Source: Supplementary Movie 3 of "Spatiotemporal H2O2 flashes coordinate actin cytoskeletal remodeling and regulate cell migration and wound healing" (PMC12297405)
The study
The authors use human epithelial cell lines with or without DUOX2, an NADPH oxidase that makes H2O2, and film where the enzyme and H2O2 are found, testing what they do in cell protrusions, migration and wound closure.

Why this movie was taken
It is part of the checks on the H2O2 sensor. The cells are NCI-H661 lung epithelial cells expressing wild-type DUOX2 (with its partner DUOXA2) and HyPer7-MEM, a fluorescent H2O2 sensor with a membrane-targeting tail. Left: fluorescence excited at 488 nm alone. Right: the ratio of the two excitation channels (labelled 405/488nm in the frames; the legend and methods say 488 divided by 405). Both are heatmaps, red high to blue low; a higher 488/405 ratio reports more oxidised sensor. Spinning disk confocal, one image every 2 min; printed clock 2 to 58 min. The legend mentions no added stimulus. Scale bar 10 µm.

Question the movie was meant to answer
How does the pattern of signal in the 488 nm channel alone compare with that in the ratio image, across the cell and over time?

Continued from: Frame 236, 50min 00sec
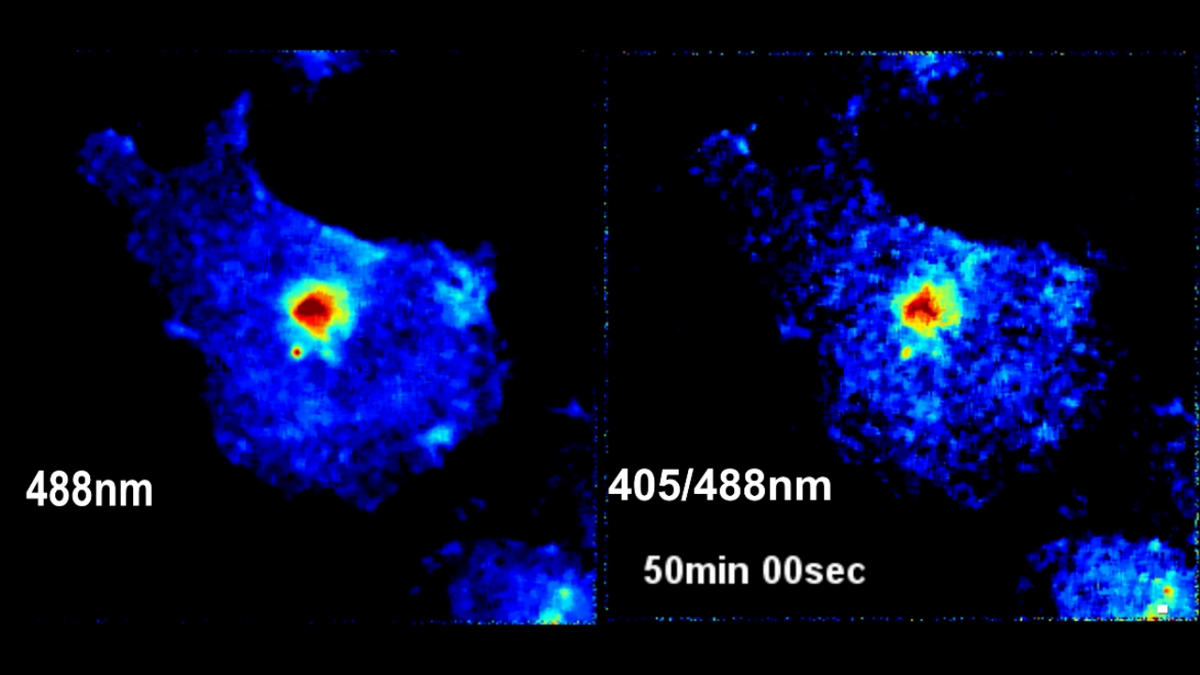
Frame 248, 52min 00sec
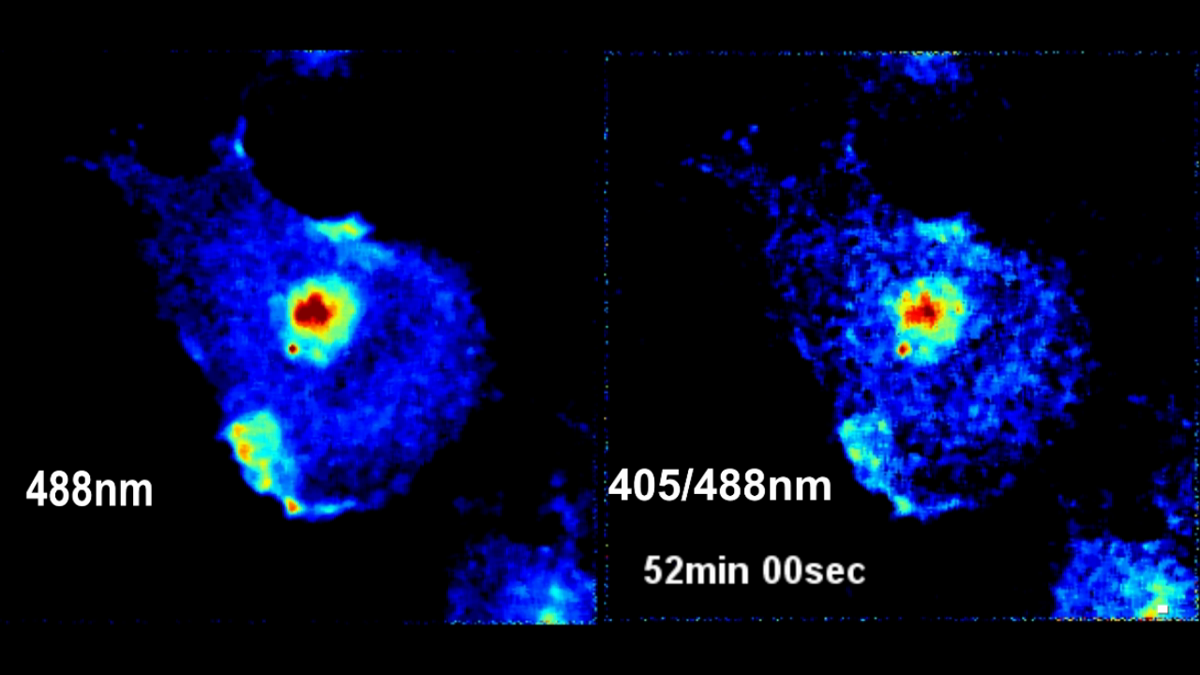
The cell builds a large, folded-looking patch at one corner of its broad end within two minutes. The patch sits where the edge was dim, and a thin rim runs from it along the newly rounded front, while the opposite flank draws in and loses both its mottled patch and its weak spot. The patch's intense 488 points fall to modest levels in the ratio, well below the central pool. Ruffled membrane therefore probably amplifies a smaller rise in oxidation, perhaps from DUOX2.

At the smooth arc, the faint wedge gives way to a stronger patch on a small outward bulge, also moderate in the ratio. Here weak signal was visible before the bulge, although one case cannot show that H2O2 drives it.

The far end's knob-tipped process withdraws to ragged strands, and its spike thins to a fibre, consistent with retraction. The satellite becomes strong again in the ratio, so its dimming at 50 min was brief or a measurement fluctuation. The central pool persists, with a smaller core in the ratio and a broad halo.

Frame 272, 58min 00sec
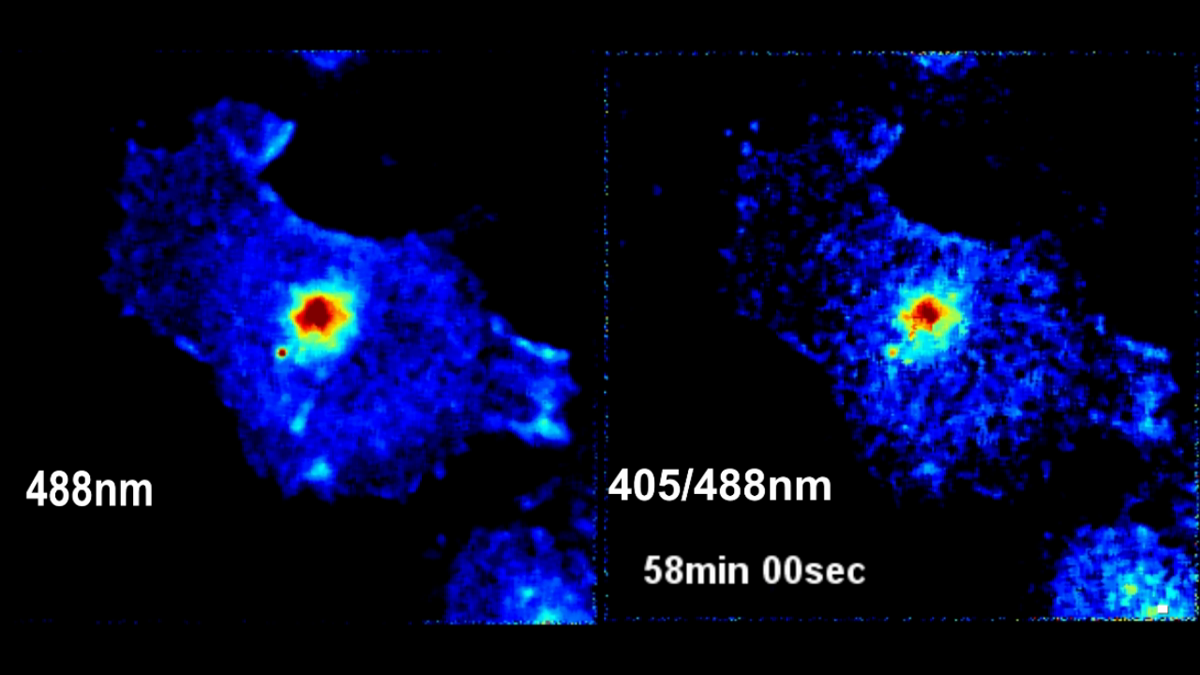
The cell peaks and then clears its broad-end signal while opening protrusions elsewhere. By 54 min the patch has become an intense front wedge with a curved band farther inward, fitting a ruffle folding back. The wedge matches the central pool at 488 but is only intermediate in the ratio, so folded membrane probably exaggerates a real rise in oxidation, perhaps from DUOX2. By 58 min the whole front that carried the wedge has drawn back, and only a weak spot and streak remain; signal and sheet were lost together.

The smooth arc's bulge flattens into a thin band, then a faint rim. The far end expands into a broad, dim sheet, with modest signal on one inner edge. A fan with brighter margins now extends from the rounded side; it appears continuous with the cell, though overlap with a neighbour's process is possible.

The satellite stays sharp at 488 but weakens in the ratio, while the central pool persists. Across the movie, both views largely agree on where and when signal rises, but 488 alone often overstates edge peaks relative to the pool.

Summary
DUOX2 with DUOXA2 is known to make H2O2 at membranes, and HyPer7-MEM reports the balance between its oxidation by H2O2 and its reduction by thioredoxin. In this single cell, apparently unstimulated, two kinds of signal appear. A central, probably perinuclear, pool stays strong from 2 to 58 min. It moves with the slowly migrating cell by about an eighth of the cell's length, and it is not constant: its brightest core grows about 3.5-fold in area at 488 but only about 1.7 to 2-fold in the ratio. Its centre reaches the top of both displays, so its true peak is hidden. A small satellite beside it varies in position, shape and brightness.

At the periphery, bands, bars and patches rise and fall. About two-thirds of sites have lost strong signal from their neighbourhood by the next image, 2 to 4 min later. They visit the arm (8, 18, 22 and 26 min), lobe (12 and 14 min), concave flank (24 min), broad end (28 to 46 min), the opposite side (40 and 48 min) and the broad end again (52 to 54 min). Many look like ruffles or folded edges, including the long ridge at 28 min and the patch at 42 min. Most newly spread membrane stays dim, so spreading alone does not bring strong signal. Local H2O2, possibly from DUOX2, probably contributes at the edge, but neither the enzyme nor actin is labelled.

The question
The movie answers partly. The 488 signal and the ratio agree well on where and when signal rises: the central pool, edge sites and neighbour's hot spot recur in both, edge signals fade in both together, and within the main cell the two views correlate at about 0.9 in every image (0.7 to 0.8 without the pool). They differ in relative strength. Edge sites usually keep about 0.6 to 0.85 of their displayed 488 level in the ratio, against about 0.9 to 1.0 for the pool. The patch at 42 min and the wedge at 54 min match or approach the pool at 488 but are only intermediate in the ratio, which is also grainier. So 488 alone maps events usefully but often overstates edge peaks. The agreement is not fully independent, because 488 is the ratio's numerator, and so tight a link would also arise if a weak 405 signal left sensor amount partly uncancelled. The 405 channel is not shown, there is no oxidation-insensitive control, and the printed 405/488 label conflicts with the legend, although the match favours 488/405.

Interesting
First, the central pool stays high in the ratio while edge sites turn over. It could be Golgi or endosomal membrane with lasting H2O2 production or slow sensor reduction. Mitochondria are another possible source: in fibroblasts, untethered HyPer7 oxidation is highest near the nucleus and follows mitochondrial density (PMC7753203). The core's larger growth at 488 suggests sensor accumulates there, though focus could contribute. Its persistence is certain; its identity and oxidation are less so. Organelle markers, a cysteine-mutant HyPer7 and DUOX2-deficient cells would test this.

Second, signal follows folded-looking edges more than spreading. About a third of bright edge sites lie largely on membrane gained since the previous image, yet no more than a fifth of the gained area is bright in any interval. Signal also fades as some fronts draw back (40 to 42 and 54 to 58 min), although a patch stays bright through the retraction at 38 min. H2O2 might accompany ruffling, or folds might gather sensor. I am moderately confident of the association, not of cause. Faster imaging with actin and membrane markers, plus DUOX inhibition or catalase, would separate these.

Third, the neighbour nearest the broad end has a body dimmer than the main cell's at 488 through most of the movie, yet higher in the ratio in nearly every image, often by half or more. Less sensor alone would not do this, so it may be more oxidised, but weak 405 signal or uneven illumination near the field's edge could mimic it. Confidence is low with so few cells; calibrating each with H2O2 and DTT would test it.

